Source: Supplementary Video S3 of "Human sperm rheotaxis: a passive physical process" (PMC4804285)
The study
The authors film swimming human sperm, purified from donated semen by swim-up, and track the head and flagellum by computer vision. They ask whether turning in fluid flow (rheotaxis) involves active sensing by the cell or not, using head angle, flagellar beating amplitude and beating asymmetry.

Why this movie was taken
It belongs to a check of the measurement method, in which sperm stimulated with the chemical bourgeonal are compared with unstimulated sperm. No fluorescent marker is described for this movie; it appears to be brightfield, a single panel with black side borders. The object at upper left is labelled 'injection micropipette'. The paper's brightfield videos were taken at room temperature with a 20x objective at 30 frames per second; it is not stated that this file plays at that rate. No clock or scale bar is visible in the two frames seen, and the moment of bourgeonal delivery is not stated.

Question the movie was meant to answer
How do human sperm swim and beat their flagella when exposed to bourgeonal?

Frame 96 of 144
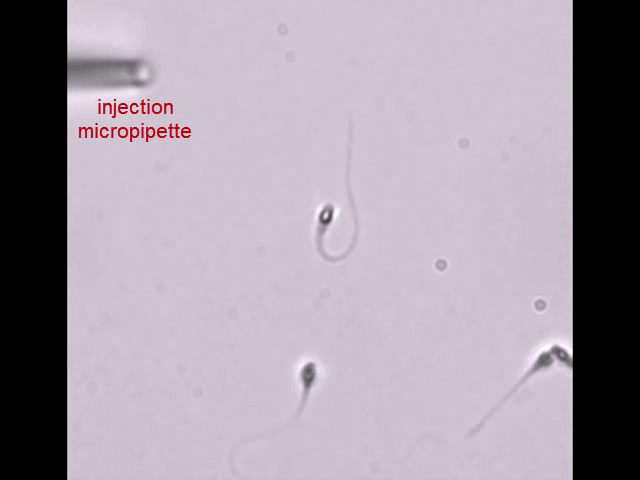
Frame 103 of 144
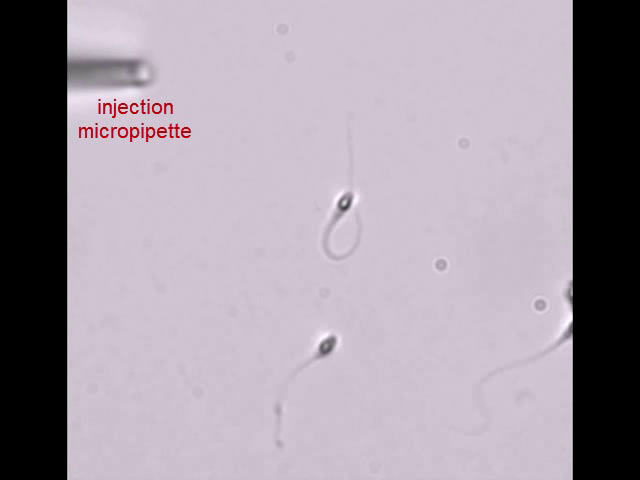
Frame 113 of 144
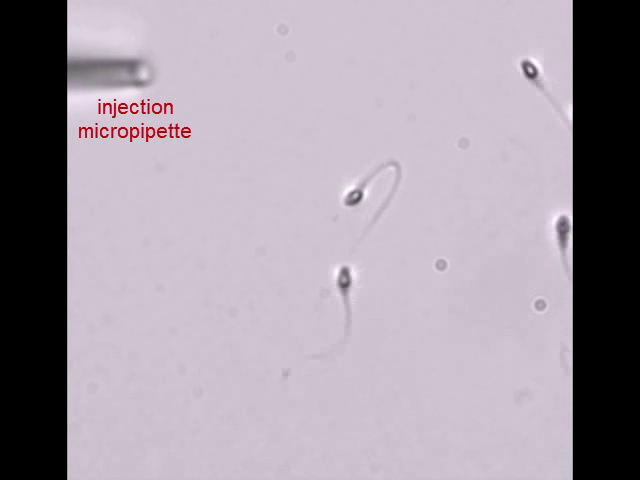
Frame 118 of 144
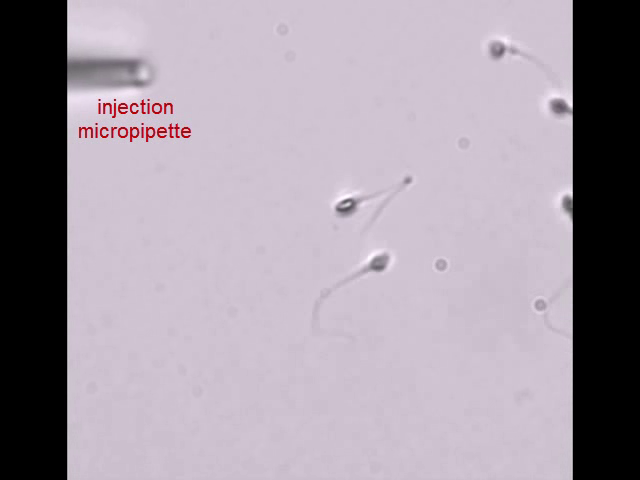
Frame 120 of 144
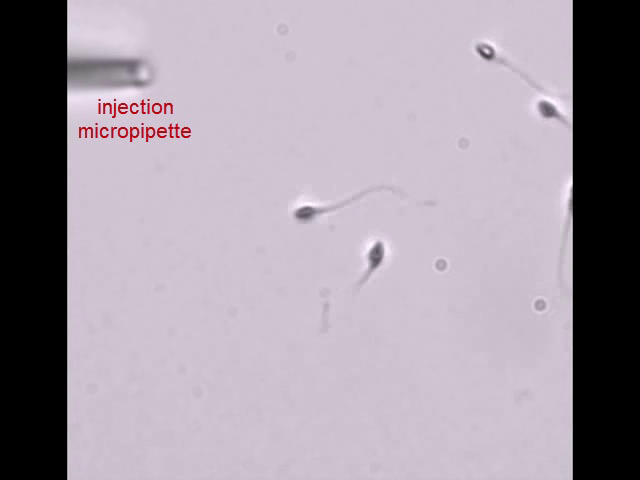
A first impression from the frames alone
Fold stays nearly fixed in space while the cell threads through it, so the head leaves along the line its own far tail had occupied. Seen: at frame 103 the head points back beside its straight far tail. At frame 107 the loop is still at nearly the same place in the field, but the head and straight proximal tail now lie close to the line the far tail occupied, and the tail end has been drawn down toward the loop. From frame 111 to 119 the V tip shifts only slightly, and away from the head, while the head moves off the other way. Inference: the bend runs tailward about as fast as the cell advances, so it pushes on the fluid with little slip, more like a snake following its track than an ordinary low-amplitude beat. The fold angle reached in the hold would then aim the next lunge. The notes treat the lunge as released bending and do not describe this no-slip geometry or the aiming.

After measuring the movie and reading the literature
Sperm fold stays put in one lunge only
In one of three measurable lunges of a single hyperactivated human sperm the tail loop stayed nearly fixed while the cell shot forward; in the other two the fold moved back about as far as the head moved forward, and the head left the line of its own far tail.

The claim fails as stated. A bourgeonal-stimulated human sperm folds its tail, holds it, then lunges. The reader proposed that the fold stays fixed while the cell threads through it, that the head leaves along the line of its far tail, and that the fold angle aims the lunge. The fold was nearly fixed in one of three measurable releases of one cell, and in none of one in calcium movie S4. A fourth fold was untraceable.

The one positive release is real. Between frames 105 and 106 the head moves 51 pixels, the loop bottom 17 and the loop centre 13; automatic tracking of the enclosed hole gives 15. The bend meanwhile advances 47 to 58 pixels along the tail, so slip is 0.15 to 0.30. The head ends about one head width beside the far-tail line, roughly parallel to it. All this is a single recorded step: 107 repeats 106. A camera frame may also be missing there, but the evidence is mixed: that class of step is largest in 18 of 28 groups, yet larger in only two of three head tracks.

The other releases go against the claim. After the third hold, which the reader cited, the V tip moves 18 pixels back while the head moves 19 forward. After the first hold the figures are 43 and 48. Apparent slips are 0.95 and 0.83, and in both the head moves further from the far-tail line. In S4 the bend top moves about 11 pixels and the head about 15. One measurement weakens these refutations: the visible tail is shorter in both releases (131-145 and 166-188 pixels against 206-215), so it is tilted or partly lost and those slips may be too high. The image displacements of fold and head do not depend on that length.

Aiming is not shown. Heading misses lunge direction by 24 to 32 degrees in three of three releases, and rough agreement is expected of a cell that swims head first.

What is seen is positions and angles; cause is untested. The likeliest reading is ordinary tailward propagation of a large hyperactivated bend with variable slip. Extreme curvature and rolling in hyperactivated sperm are known, nearest in mouse (PMC4354980). The source paper's text passages, supplement, Figures S1, S2 and 3 show no bend slip or lunge direction. What remains is one low-slip closed-loop release, which would need high-speed three-dimensional imaging of many cells.

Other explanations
1) General track-following release with little slip (about 7%). For: release 2. Against: releases 1 and 3 and the S4 release; the reader's own refutation criterion is met in the image plane.
2) Low slip only when the bend has closed into a loop (about 15%). For: release 2, slip 0.15-0.30. Against: n=1, one step; the fourth fold also closed (frame 130) yet no comparable lunge is seen at 131, though it was defocused.
3) Undersampling, bend mis-identity or projection of a rolling tail explains release 2 (about 13%). For: single step, whole shape changed by 108. Against: loops in 105 and 106 share handedness and floor (y about 257).
4) Aiming by the hold angle: heading misses the lunge by 32, 24 and 32 deg in 3 releases. Rough agreement is expected of any cell that advances head first; not shown, and not excluded with n=3.

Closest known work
Nearest: PMC4354980 (opened in part), free-swimming hyperactivated mouse sperm at high speed: extreme proximal curvature, alternating excursions, rolling tied to the beat. Same kind of motion; different species and no bend slip in the passages read.
PMC10063217 (opened in part): human sperm model and data with high-curvature hyperactivated beats; no threading or aiming in the passages read.
PMC4448887 (opened in part): hyperactivation in adhered human sperm; heads fixed, so slip in the field cannot be tested.
PMC4667638 (opened in part): 'slither' means planar swimming within 1 micrometre of a surface, above 20 mPa.s; not track-following.
PMC5636881 (opened in part): squid sperm turn by a sequence of waveforms (abstract).
Smith et al. 2009 on bend propagation in human sperm was seen only as a citation.
Left as new: only the single low-slip release of a closed loop.

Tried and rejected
Automatic path tracing failed at 103-106, where the far tail passes behind the head (lengths 303-311 px at 103-105); replaced by hand-placed centrelines. Progressive-cell slip: beats undersampled. Progressive-cell trackers swapped cells; with a tighter gate, two of four entries merged onto one cell, leaving three tracks, and in the merged track the suspect step was not the largest. The label fade has a different cadence and could not serve as a clock. S4 distal tail too dim. The fourth fold (123-131) was too defocused at release. A check failed on a syntax error and was rerun as a check.

